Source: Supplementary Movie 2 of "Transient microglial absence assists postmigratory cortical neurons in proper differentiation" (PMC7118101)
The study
The authors ask what controls where microglia sit in the developing mouse cerebral wall, especially in the cortical plate (CP, the outer zone where newly arrived neurons collect), and whether their position matters for neurons. They use live imaging of slices and of embryos in utero, explants, knockouts and cocultures.

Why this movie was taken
It tests the role of the meninges, the covering of the brain's outer surface. A coronal forebrain slice (cut at 350 µm) from an E14 CX3CR1-GFP mouse had its meninges detached and was cultured in collagen gel. Green is CX3CR1-GFP, which labels microglia and also perivascular macrophages; the grey image appears to be transmitted light. Single panel; the outer (basal) side appears to be at the top, though no label says so. Pink and cyan arrowheads mark microglial cell bodies that the authors sorted by behaviour. One image every 5 min for 8 h; printed clock 00:00 to 08:00 (h:min). Scale bar 50 µm.

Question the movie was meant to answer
Without the meninges, do microglia that start in the CP move, and if so in which direction and how far?

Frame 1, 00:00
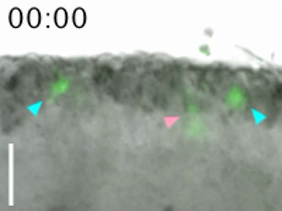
The outer wall of the E14 forebrain contains newly arrived neurons settling in the CP, radial glial fibres spanning the wall to the pial surface, and sparse microglia, yolk-sac-derived macrophages that crawl among them. Normally the meninges cover this surface and express the chemokine CXCL12, which can attract cells bearing its receptor CXCR4; the deep SVZ expresses it too. In other work on intact slices, most CP microglia move outward and gather beneath the meninges [PMC8732885]. Here that covering is gone, so the slice asks whether this outward movement needs it. If so, CP microglia should fail to climb; they need not sink unless deeper tissue also draws them. Stripping may also injure radial glial endfeet and the basement membrane, and damage could instead attract microglia to the surface.

At the start, the bare edge directly faces the gel, and a few CX3CR1-GFP cells lie within the outer wall. The two cyan-marked cells sit roughly 25 µm below the surface, within a darker outer band some 35–45 µm thick; one has a short process toward the surface, the other is compact and rounded. The pink-marked cell lies at the band's inner edge, with GFP from about 35 µm down and a fainter part extending further inward, either its own process or an out-of-focus neighbour. Their positions suggest the middle and inner CP, though no layer marker confirms this, and GFP alone cannot exclude perivascular macrophages. One frame cannot show whether any cell is moving.

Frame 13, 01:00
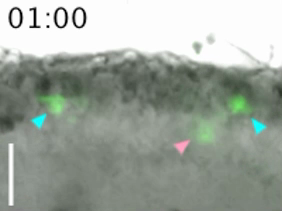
Within the first hour the microglia shift inward from the bare surface, unevenly. The left cyan-marked cell extends processes both toward the surface and inward. Between 00:20 and 00:30 its outer process disappears and its body jumps about 13 µm deeper, then stays near 40 µm below the surface while it bends into a curved arm and compacts again. This looks like amoeboid crawling: probably actin-driven protrusion inward, then actomyosin contraction pulling the rear free, followed by local probing.

The pink-marked cell loses its outer GFP part by 00:20, leaving the inner body about 55 µm down. The earlier "process or neighbour" now looks more like one cell gathering itself inward, though the outer part may have left focus. The inner body itself advances only a few micrometres. The right cyan-marked cell moves about 5 µm.

The tissue edge stays nearly level, so tissue shift alone cannot explain the left cell's jump. In the study's companion slice with intact meninges, two of three CP microglia have already climbed 20–40 µm to just beneath the meninges by 00:55. Here no marked cell climbs. That fits lost meningeal attraction, which would remove the outward pull; the inward steps could still be wandering or a response to deeper cues.

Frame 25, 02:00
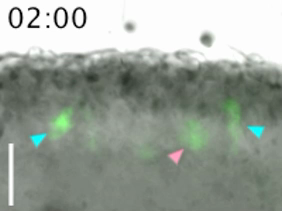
The left cyan-marked microglia makes a second inward step, by a clear crawling cycle. By 01:10 it stretches radially to about 35 µm, then by 01:20 its outer end pulls in and the body compacts about 60 µm below the bare surface. The cell probably protrudes inward, grips, and contracts its rear. Its radial alignment suggests guidance by radial glial fibres or axons, which are unlabelled here. The cell then reaches about 65 µm, shrinks to a small spot at 01:40, vanishes at 01:45, and returns from 01:50 to be bright at 55 µm by 02:00. Losing and regaining focus explains this better than GFP loss, and the step partly reverses: net gain is about 15 µm.

The right cyan-marked cell stays within the darker band, flattening along it from 01:35 and slipping several micrometres sideways. Between 01:55 and 02:00 it elongates inward to about 45 µm, its outer end still in place. The pink-marked cell remodels but scarcely advances. Such unsynchronized starts argue against bulk tissue movement, and repeated inward steps weaken pure wandering without excluding it.

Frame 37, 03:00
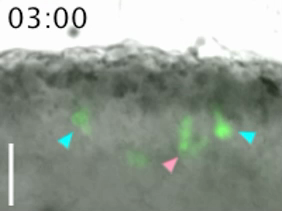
The right cyan-marked microglia completes its inward step. By 02:10 the outer end that lingered near 35 µm is gone and the soma has compacted about 57 µm below the bare surface, fitting rear contraction after a leading protrusion. It then holds that depth for 50 minutes, keeping a short outward process at 03:00.

The left cyan-marked cell instead shifts sideways about 15 µm by 02:10, into an area of faint GFP that was probably its own branch, though a neighbour coming into focus is possible. It then rounds up near 55 µm with no net inward gain, so strictly radial guidance looks less certain. Both cells pause just beneath the darker outer band, perhaps the lower CP border, where tangential axons or different adhesion could change their crawling.

The pink-marked microglia branches continually, briefly probing inward to about 85 µm, but its centre stays near 65 µm: protrusion without translocation. Without the meninges, inward movement is thus episodic, not steady.

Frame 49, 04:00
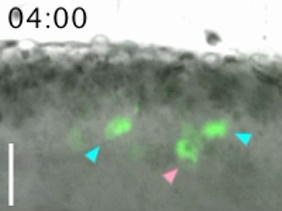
The left cyan-marked microglia now travels tangentially, with a clear protrude-then-follow cycle. It rounds up until 03:30, sends a thin process along the layer at 03:40, and by 03:50 this reaches about 30 µm with a swollen tip. Within the next ten minutes the soma lies near that tip, a jump of about 26 µm, probably pulled forward by actomyosin once the tip gripped. Its depth reaches about 67 µm, but part of that gain comes from outward swelling of the bare edge. Radial fibres cannot guide this step; tangential axons might.

The pink-marked microglia's centre sinks to nearly 80 µm, its first substantial advance. From about 03:10 its GFP forms a ring around a dark core some 5 µm wide, which opens toward the interior by 04:00. It may be engulfing a cell or debris, or simply hold a vacuole.

The right cyan-marked cell keeps its depth near 60 µm and stretches sideways, close to its pink-marked neighbour. Below the outer band, inward travel thus gives way partly to lateral exploration.

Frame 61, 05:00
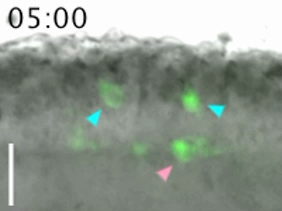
Both cyan-marked microglia reverse and crawl back outward, re-entering the inner part of the darker band. The right one sends a thin process about 30 µm obliquely toward the surface by 04:30. Its soma pours into that process by 04:40, trails a tail at 04:50, then compacts about 46 µm deep, up from 60: protrusion, then probably rear contraction. The left one probes outward from 04:20 to 04:40, pulls that process in, then shifts about 22 µm outward between 04:50 and 05:00. It is now dim, with GFP forming a rim, so it may surround a cell or vacuole, or be out of focus. The surrounding tissue creeps outward by only about 3 µm in this hour, so most of both steps is the cells' own.

The pink-marked cell does not follow. Its ring has filled in, while fainter GFP spreads laterally beside it, either branches or an overlapping neighbour; swelling of the edge accounts for its apparent gain to about 86 µm.

The band's lower border is therefore not a one-way barrier. Wandering, or damage signals from the stripped surface, could explain the return; loss of the meninges does not force steady inward travel.

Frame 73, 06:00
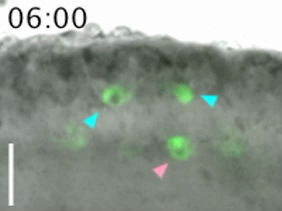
The cyan-marked microglia stop migrating and hold near the inner edge of the darker band, although the left one keeps probing. At 05:05 it throws a process about 30 µm toward the bare surface. GFP then gathers at that process's base at 05:10, but by 05:15 the cell has pulled back instead of following. Thin processes next reach inward between 05:25 and 05:35, and one sideways at 05:40, while its soma stays about 50 µm deep. Its GFP ring persists around a dark core roughly 6 µm wide and becomes sharper, making defocus a weaker explanation. A phagosome holding a cell or debris is plausible, as is a vacuole, since soluble GFP normally enters the nucleus. The right cell stays compact near 45 µm, with only a small lateral drift.

The pink-marked cell rounds up near 87 µm, again around dark pockets. Fainter GFP beside it forms a distinct body and moves away until about 40 µm separates them at 06:00, so it is probably a neighbour. Division is possible, though no clear cytokinesis is visible.

Without the meninges, microglia can therefore probe the surface side without committing to it and pause at different depths; possible cargo handling might contribute to this pause.

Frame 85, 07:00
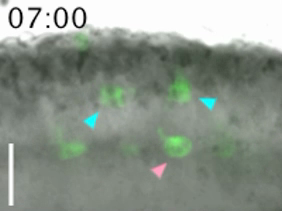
The right cyan-marked microglia turns its exploration back toward the bare surface. A small side branch that persisted to 06:40 is gone by 06:50, when a radial process reaches about 20 µm outward. The soma then broadens into its base but gains only about 2 µm on the surrounding tissue, so its depth stays near 40–45 µm: actin-driven protrusion with almost no pull behind it.

The left microglia stays near 48 µm. Its single ring gives way to patchy GFP around several dark pockets, perhaps cargo being divided or vacuoles multiplying, though a focus change could contribute. The pink-marked microglia also holds near 85 µm, with GFP still around dark cores, and sends a thin outward process by 07:00. The deep neighbour beside it remains separate.

An unmarked GFP-positive cell seems to cross the outer band to the bare edge. A faint patch lies about 30 µm deep at 06:40, just under the edge at 06:45, and as a rounded cell at the edge by 06:50. Some 40 µm in ten minutes is faster than the marked cells crawl, so it could be a macrophage loose on the slice face, or separate cells entering focus; its origin before 06:40 is not visible. If it is one microglia, losing the meninges does not bar every cell from reaching the surface.

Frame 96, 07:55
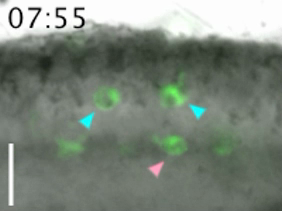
The right cyan-marked microglia abandons its outward probe and tests the tissue inward, but its soma does not follow. By 07:10 a GFP spot lies about 20 µm inward, probably the tip of a process whose shaft is out of focus. After compacting at 07:20, the cell sends a thicker arm nearly to the pink-marked cell at 07:35, pulls most of it back by 07:45 and extends a thin process outward again by 07:55. Retraction could follow weak adhesion or contact with that neighbour, though overlap in depth could mimic contact. The soma, now a GFP ring, remains around 45 µm deep, so the outward reach at 07:00 did not begin a sustained return.

The left cyan-marked microglia rounds into a large ring with dark pockets, consistent with cargo or vacuoles, without net travel. The pink-marked cell still holds near 85 µm. The GFP-positive cell at the bare edge wanders some 20–25 µm along the surface and back while it dims, staying outside the wall's dark band.

After nearly eight hours, all three marked cells sit farther below the bare edge than they began, but for the cyan-marked pair much of this is the outer wall expanding past them. None has gathered at the surface, where CP microglia end up in the study's intact slices.

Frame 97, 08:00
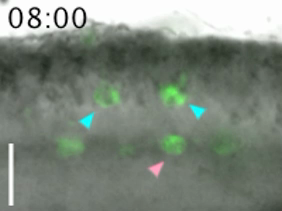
The marked microglia mostly hold position over these last five minutes, changing shape without migrating. The pink-marked cell loses its short outward process and rounds up, and the right cyan-marked cell keeps a fainter outward process. The left cyan-marked cell dims and becomes patchier around its dark pockets; a small focus shift could contribute, so this is weak evidence for cargo processing. The pink-marked cell and its unmarked neighbours rest at a similar depth along a thin darker band, perhaps the lower CP border or subplate, where adhesion or local cues could hold them. GFP at the bare edge brightens slightly, several micrometres further along the surface; it may be a crawling macrophage, although different cells in focus could look the same.

Over eight hours, the pink-marked cell has travelled about 30 µm inward relative to that deep band. The cyan-marked cells made an inward excursion and came most of the way back, ending only about 10–15 µm closer to it; the rest of their extra depth is swelling of the outer wall. No marked cell migrated outward overall, whereas in the companion intact slice three CP microglia climbed about 25–65 µm to gather beneath the meninges. This fits loss of a meningeal attraction: the outward bias disappears, but steady inward travel does not replace it.

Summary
In this meninges-stripped E14 wall, microglia crawl in amoeboid cycles: a process extends, the soma follows, and the rear retracts, probably through actin-driven protrusion and actomyosin contraction. The cyan-marked cells start about 25 µm below the bare surface, inside the darker outer band that is probably CP. By 02:10 both have moved in unsynchronized steps to about 55–57 µm, beneath that band. They then travel partly sideways, reverse outward between about 04:20 and 05:00, and hold near the band's inner edge until 08:00, still extending and retracting processes in several directions. The pink-marked microglia remodels near 65 µm, reaches a thin deep dark boundary by 04:00, and stays there.

The outer edge moves outward by roughly 20–25 µm, mostly after 02:10, and deeper tissue follows by less, so late depths below the surface overstate the cells' own travel. Measured against the deep boundary, the cyan-marked cells end only about 10–15 µm inward of where they began, while the pink-marked cell ends about 30 µm inward. What is missing is sustained outward travel.

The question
Yes, they move, but without the outward bias of intact slices. Between 00:00 and 02:10, when the tissue is almost still, both cyan-marked cells go about 30 µm inward; the 02:00 frame shows the left one below the band and the right one stretching inward. By the 05:00 frame both have returned most of that way, so over eight hours they are nearly stationary in net terms. The pink-marked microglia moves inward about 30 µm and stays. This matches the movie's legend, which classes the pink-marked cell as migrating inward (apicalward) and the cyan-marked cells as stationary. In the companion slice with intact meninges, three CP microglia climb about 25–65 µm and gather beneath the meninges, and two wild-type cells in another companion movie also climb, whereas a Cxcr4-deficient cell does not. Together these support meningeal attraction of CP microglia, with CXCL12–CXCR4 a likely route, as a review from other work also concludes [PMC8732885]. With three marked cells in one slice, no layer marker and possible stripping injury, this movie alone cannot prove the cause. One unmarked GFP-positive cell also appears at the bare edge at 06:50, so reaching the surface may not be fully blocked.

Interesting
First, the pink-marked cell and unmarked GFP-positive cells settle along one deep boundary at 05:00–08:00. Adhesion or a local cue at the lower CP border or subplate could hold them. The alignment is clear and its cause uncertain; layer and axon staining, then perturbation of candidate cues, would test this.

Second, the marked microglia form GFP rings around dark cores, clearest at 06:00 on the left and at 07:00 in the pink-marked cell. They could contain engulfed cells or debris, or be vacuoles. Wild-type CP microglia in a companion slice show similar rings while climbing, so rings need not come from stripping and do not stop migration. Confidence in phagocytosis is low to moderate; CD68, labelled neurons, death markers and confocal imaging would test it.

Third, the cyan-marked cells approach each other, from about 140 µm apart to 65 µm by 05:00, and reverse outward at similar times. Tissue deformation accounts for only a small part of the approach. They could share a local attractant or injury signal, but two cells may coincide by chance. Many tracked cells with labelled neighbours as tissue references, plus ATP-receptor (P2Y12) blockade, would distinguish these.

